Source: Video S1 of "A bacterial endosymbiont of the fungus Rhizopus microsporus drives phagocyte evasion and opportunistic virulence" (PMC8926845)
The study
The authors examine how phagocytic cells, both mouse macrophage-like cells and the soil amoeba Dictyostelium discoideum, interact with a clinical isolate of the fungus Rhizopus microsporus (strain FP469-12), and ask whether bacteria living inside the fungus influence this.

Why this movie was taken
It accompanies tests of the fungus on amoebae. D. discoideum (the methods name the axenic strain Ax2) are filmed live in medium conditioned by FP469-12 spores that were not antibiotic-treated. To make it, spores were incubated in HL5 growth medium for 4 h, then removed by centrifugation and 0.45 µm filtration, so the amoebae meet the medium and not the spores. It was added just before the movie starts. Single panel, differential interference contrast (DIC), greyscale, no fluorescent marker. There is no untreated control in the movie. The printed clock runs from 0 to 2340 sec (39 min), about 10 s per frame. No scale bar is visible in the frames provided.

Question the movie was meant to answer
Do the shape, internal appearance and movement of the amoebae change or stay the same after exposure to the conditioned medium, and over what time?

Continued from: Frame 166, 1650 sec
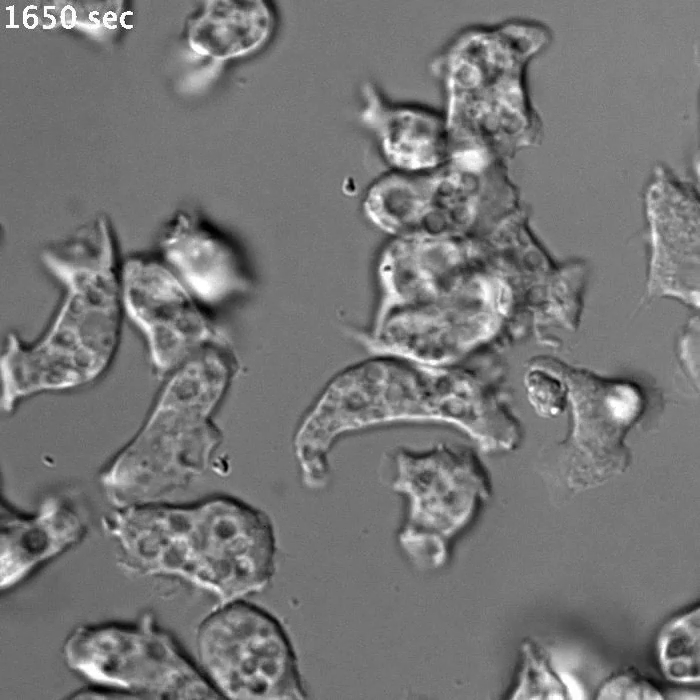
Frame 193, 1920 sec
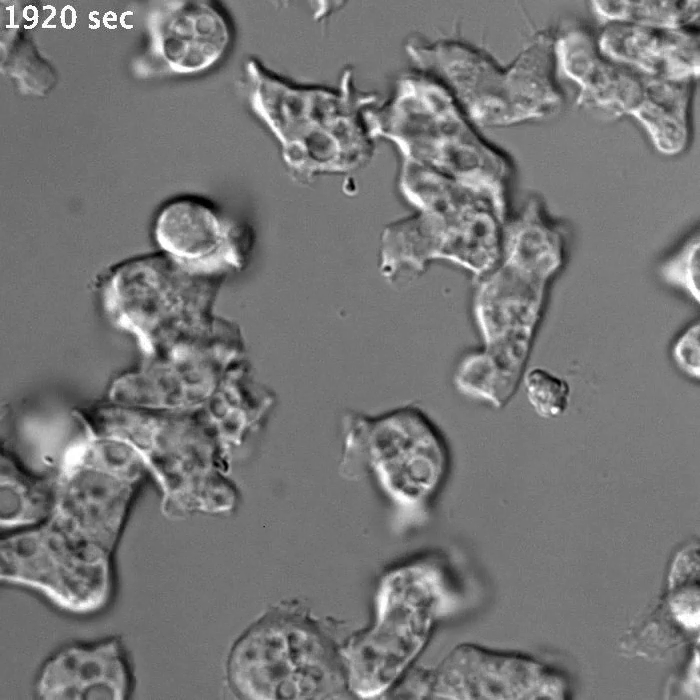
The amoebae still assemble actin, adhere and retract at 32 minutes, even though most carry conspicuous vacuoles. The central group breaks up: its cells form a star around the debris by 1740-1780 sec, then part. One file re-forms from the upper cells toward the debris while the left-hand cells pack into a column. Starvation-driven streaming normally takes hours, so contact and random crawling explain this better. The granular amoeba that had curled around the debris crawls away by 1780 sec and leaves it behind, so it did not engulf it.

The spiky upper cell keeps several ring-outlined compartments while flat and fringed, so thickening alone cannot explain its vacuolation. In the rounded cell above, crowded compartments give way to about four large ones, probably by fusion or swelling, though focus may contribute. A two-lobed sheet at upper right remains finely granular, so load still varies.

The granular cell on the left becomes a smooth dome with an elongating, partly unfocused lobe. Mitosis or detachment both remain possible; no separated daughters are resolved.

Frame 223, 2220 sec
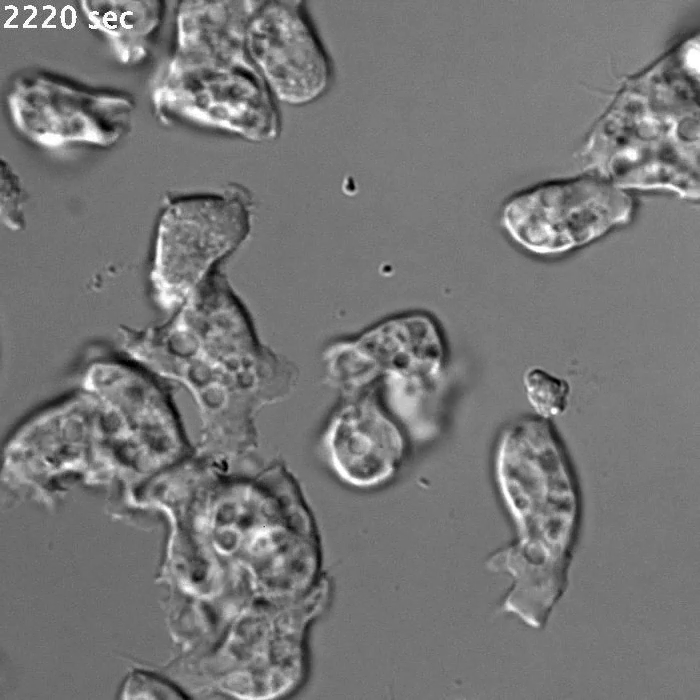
The amoebae are still fully motile at 37 minutes, and their heavy vacuole load looks real in spread cells too. Beneath the granular dome, a compact cell spreads a thin, fringed sheet from about 2120 sec, yet keeps several large, ring-outlined compartments. Its earlier crowded interior showed smaller ones, so fusion or swelling is plausible, though focus also changed. They are probably macropinosomes or related fluid-filled compartments, and without a control their cause stays open.

The dome itself loses its unfocused lobe, stays round to about 2070 sec, then flattens and ruffles its margin by 2170-2220 sec as a single cell. This recovery favours temporary weak adhesion over the mitosis I kept open. It remains finely granular and vacuole-poor, so load still differs between neighbours.

The upper file splits by 2120 sec; one vacuolated cell crawls away to meet a flat, similarly vacuolated neighbour. Another, beside the debris, leaves it uneaten and extends a broad, clear front. Cells arriving from below overlap the left-hand group.

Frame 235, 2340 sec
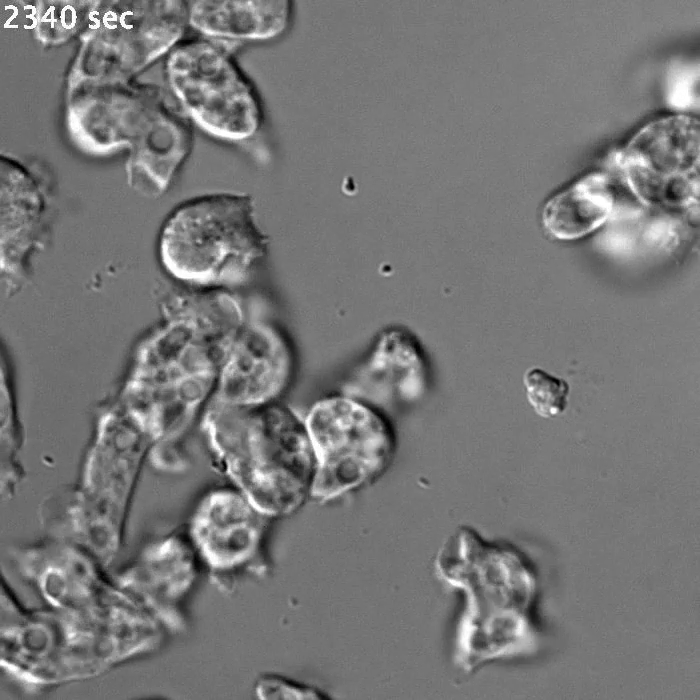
The amoebae end the 39 minutes alive and motile, but mostly vacuolated. The cell that left the debris withdraws its broad clear front by 2260 sec, then pushes a forked projection from its side by 2280-2320 sec, so it repolarises within about a minute while carrying large compartments. The cell beneath the granular dome spreads a thin sheet toward the neighbouring pair at 2240-2260 sec, then contracts among overlapping cells. One of that pair ruffles and rounds, keeping a large ring-outlined vacuole throughout. An upper cell carries a similar vacuole into its flat front from 2300 sec, so thickness alone does not reveal it.

The dome rounds behind a ragged front and remains granular and vacuole-poor, so the change is still not universal. Over the movie, vacuolation becomes prominent from about 12 minutes while actin-driven crawling continues and no lysis is evident. Altered macropinosome traffic or osmotic balance could explain this; without a control, the medium's role remains unproven.

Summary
Dictyostelium amoebae crawl by actin-driven protrusion and myosin-powered retraction, drink medium by macropinocytosis, and expel water through contractile vacuoles. At 0 sec most are spread, ruffled and finely granular, with a few clear vacuoles. Over the first 10 min they repeatedly contract, spread and regroup, and these reversible changes do not amount to a lasting shape response. One granular cell beside the debris rounds at about 300 sec, lengthens from 360 sec, develops a waist by 420 sec and parts into two by 540 sec. This is almost certainly a division, and it is completed in the conditioned medium.

Ring-outlined compartments are already obvious in some cells at 420 sec. They become prominent from about 730 sec, and several cells are packed by 890 sec. One cell can be followed throughout this change: it shows few compartments up to 310 sec, is filled by 730 sec, and is still packed at 1670 sec. A few cells later show a handful of larger compartments (1860-1920 and 2070-2220 sec), probably through fusion or swelling. Most cells look vacuolated by 1650 sec and remain so at 2340 sec, although some stay granular. Throughout, loaded cells still polarise, adhere and crawl, and no lysis is evident.

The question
The movie answers this partly. Internal appearance changes: compare the mostly granular cells at 0 sec with the vacuole-filled cells at 890, 1350 and 2340 sec. The change is uneven, and early vacuoles at 0 and 420 sec show it is an increase rather than a new feature. Flat cells also keep many or large vacuoles at 800, 1920, 2220 and 2340 sec, so thickness alone does not explain it. Coarse texture inside the cells rises by about 40% over the movie, but fine texture rises by about 20% too, so focus or contrast may exaggerate the change. Shape fluctuates, with no uniform or permanent rounding. Movement persists for 39 min, though speed was not measured.

Cells enter and leave the field, and focus varies, so the fraction affected is uncertain. Without an untreated control, the movie cannot attribute vacuolation to the conditioned medium, fungal products or bacteria.

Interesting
1. Vacuole load differs between neighbours: the smooth oval cell and the granular dome are most likely one cell, followed from about 220 to 2340 sec, and it stays vacuole-poor while its neighbours fill. The likely sisters were also poor in large vacuoles after separating; in other work, Dictyostelium suppresses endocytosis in early mitosis (PMC7156592). Cell-cycle stage or fluid uptake might set sensitivity. The difference is clear; the cause is a guess. Test by tracking cells with a histone reporter and fluorescent dextran, with and without conditioned medium.

2. Many compartments last for minutes, and a few cells come to hold fewer, larger ones. This could reflect fusion, swelling or stalled processing; in other work, Dictyostelium lacking PIKfyve fill with swollen macropinosomes (PMC6382210). I am fairly sure of the persistence, less sure of the enlargement because focus shifts, and unsure of the mechanism. Dextran pulse-chase with a contractile-vacuole marker such as dajumin-GFP would identify them; an osmolarity-matched control would test water stress.

3. Amoebae touch, overlap and curl around the debris, yet none is seen to remove it. It may be stuck or unattractive, or uptake may be impaired. Non-removal is well supported; impairment is speculative. Compare uptake of beads and yeast in control and conditioned medium.

